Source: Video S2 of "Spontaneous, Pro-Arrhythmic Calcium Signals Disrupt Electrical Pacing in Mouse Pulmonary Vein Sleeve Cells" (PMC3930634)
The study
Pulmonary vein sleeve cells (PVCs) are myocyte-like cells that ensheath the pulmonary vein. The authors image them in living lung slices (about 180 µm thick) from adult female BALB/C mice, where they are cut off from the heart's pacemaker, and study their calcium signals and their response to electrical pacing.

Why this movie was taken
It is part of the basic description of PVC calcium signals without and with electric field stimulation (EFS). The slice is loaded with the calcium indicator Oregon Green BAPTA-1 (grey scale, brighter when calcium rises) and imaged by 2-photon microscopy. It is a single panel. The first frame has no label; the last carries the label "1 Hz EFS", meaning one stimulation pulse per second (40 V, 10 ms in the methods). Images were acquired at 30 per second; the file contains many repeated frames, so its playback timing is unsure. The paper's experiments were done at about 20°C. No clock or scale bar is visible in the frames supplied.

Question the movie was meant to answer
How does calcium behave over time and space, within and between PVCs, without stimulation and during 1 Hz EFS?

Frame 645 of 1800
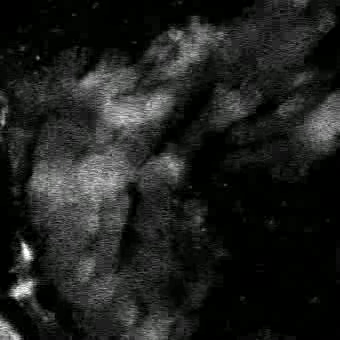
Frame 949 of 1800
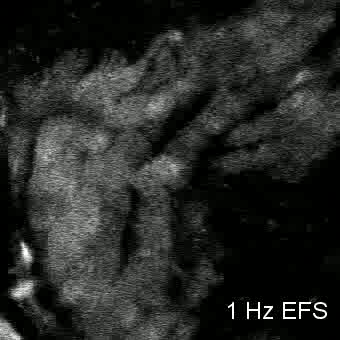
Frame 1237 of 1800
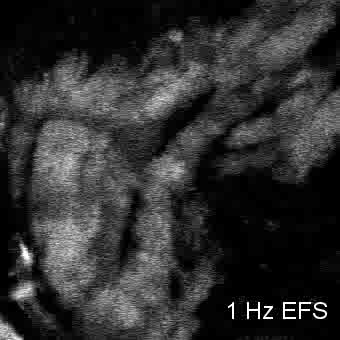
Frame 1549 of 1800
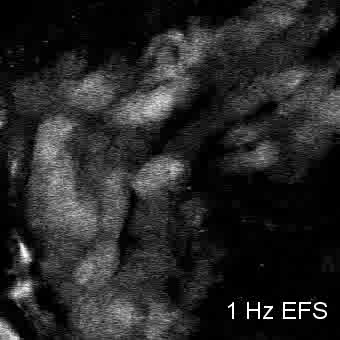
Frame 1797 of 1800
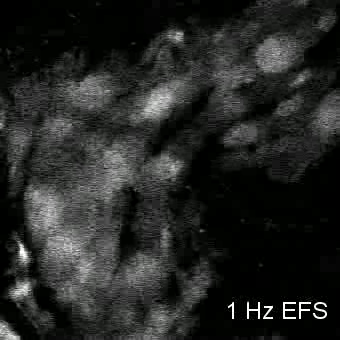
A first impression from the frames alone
Driven calcium release falls to about a third just after a local spontaneous wave and recovers within about half a second. Seen: the dim parts of each shared rise change from beat to beat and match where a wave has just passed. The upper strip is weak around frame 1237, while the upper outer part of the broad area is weak at 1078 and before 1797. My earlier measurements gave about one third of usual wave height when the local wave crested about 6 frames earlier, nearly two thirds at 9 frames, and almost full height by 12 to 15 frames. Spontaneous waves therefore write a moving map of unresponsive tissue onto each paced beat. Established: ryanodine receptors and local SR calcium need time to recover after release. Inference: recovery within about 0.4 to 0.5 s (if playback is near 30 frames per second) looks fast for about 20°C, and would help explain why waves return before the next pulse.

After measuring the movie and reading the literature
Fresh calcium waves briefly weaken paced calcium release
When an electrical pulse arrives, patches of mouse pulmonary-vein muscle that a spontaneous calcium wave crossed about a fifth of a second earlier respond only weakly, and they respond almost fully again within about 0.4 seconds; the source paper already shows and explains the effect, but does not plot this recovery curve.

Pulmonary vein sleeve cells make their own calcium waves while the slice is paced once a second. Does a wave that has just crossed a patch weaken its response to the next pulse, and how quickly does the patch recover?

It is weakened. Driven rises keep a 31.8-frame clock. Tissue crossed by a wave less than 7 frames earlier responded less than rested tissue in 25 of 25 usable pulses and 272 of 279 blocks. After subtracting the earlier wave's decay, the driven rise was 28% of rested at 5-6 frames, 42% at 6-7, 65% at 7-8, 80% at 8-9 and 97% at 11-13. Half recovery takes about 0.2 s and full recovery about 0.4 s. An earlier, contaminated decay template gave a steeper curve, so the exact shape depends on the baseline. The first reader's figures fit broadly.

Artefacts do not explain it. Just-waved tissue stayed near half the brightness rested tissue reached, leaving the indicator room to rise. Sham pulses give 0.02-0.18 excess at lags up to 10 frames. Swapping wave maps between pulses cut the difference from 0.555 to a mean of 0.049. Twitch shifts are 1-3 pixels against 10-pixel blocks, and bright debris barely changes. Local focus change was not measured.

The mechanism was not tested: there is no voltage, SR calcium or cell outline. The response depends on local timing far more than on timing 20-40 pixels away (slope 0.104 against 0.012), although a first, unfiltered regression pointed the other way. This favours local refractoriness of release over whole cells failing to fire. Receptor recovery and store refilling cannot be separated, and whether quick recovery explains the early return of waves is untested.

The finding is in substance the source paper's own. Its text says that a wave just before a pulse prevents a response, and invokes a refractory period. Fig. 3A shows driven responses covering only part of a cell while a wave crosses it, and Fig. 3C reports roughly 220-250 ms from spontaneous event to next driven response. Fig. 4 shows pacing at 2-3 Hz. Fig. 5 and Fig. S4 add nothing on delay. What remains new is a graded, local recovery curve from one slice, and the remark that the Video S2 legend's 'all PVCs' overstates uniformity.

Recovery looks quick beside rabbit atrial cells (tau 428 ms), but the protocols differ. No second paced calcium movie was available. This is a sound, ordinary confirmation, so interest is low.

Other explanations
1. Failed excitation of whole cells, about 10%. For: the first, unfiltered regression gave neighbourhood lag a larger slope (0.039) than local lag (0.020), and the paper notes other causes of uneven response. Against: once blocks in a new upstroke were removed, the local slope dominates (0.104 against 0.012); Fig. 3A pulses 5, 13 and 15 show partial responses within one cell. Borders were not traced.
2. Indicator saturation or raised baseline, under 5% as the sole cause at lags up to 7: level 0.47-0.56 against about 1.04 when rested. It can bend the curve at longer lags, where the measures disagree.
3. Twitch movement or focus, about 3%: in-plane shifts 1-3 px against 10 px blocks; bright debris changes 39.9 to 41.0 around pulses, SD 1.4. Local out-of-plane movement was not measured.
4. Fixed differences between sites, under 3%: 272 of 279 blocks show it against themselves.
5. Chance coincidence with wave decay, under 2%: sham pulses do not recover the driven level.

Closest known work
PMC3930634 (opened): nearest; same movie, effect and proposed mechanism. Left as new: only the graded recovery curve and its 2D local form, from one slice.
PMC9067505 (opened): rabbit atrial cells, 22-24°C, two voltage steps; recovery of the transient tau 428±34 ms, I_Ca 237±46 ms. Same: restitution of triggered release. Differs: whole cell, no preceding spontaneous wave, 250 ms steps with delay counted differently.
PMC6062622 (opened): rat trabeculae, refractory gap after a stimulated twitch before spontaneous contractions; reverse order.
PMC5818479 (opened): rat pulmonary vein cells, evoked transients and waves; passages read do not relate them by delay.
PMC5796647, PMC8539281, PMC3563653, PMC4290493 (not opened; search openings). Classic single-myocyte work was searched for and not found here.

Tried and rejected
Results against or weakening the reading: 7 of 279 blocks did not follow it and 1 of 23 pulses failed the pair test. The first regression favoured neighbourhood over local lag and the first rested reference was contaminated by blocks in a fresh wave; both were redone. The first decay template was contaminated at long lag and made recovery look faster (a check against), so my earlier statement that recovery is faster than the first reader found is withdrawn. In a check fractions at lag 24-34 were 0.88-0.89, not 1. Sham excess of 0.26-0.33 at lags 11-16 slightly inflates the rested reference. Fifteen of the blocks' pulses were not individually inspected by eye. Lags carry up to about 3 frames of uncertainty, as pulse time is inferred from the first bright sample. Cells were not segmented. No fully matching frames appear at the 3-frame step; duplication inside it cannot be excluded.

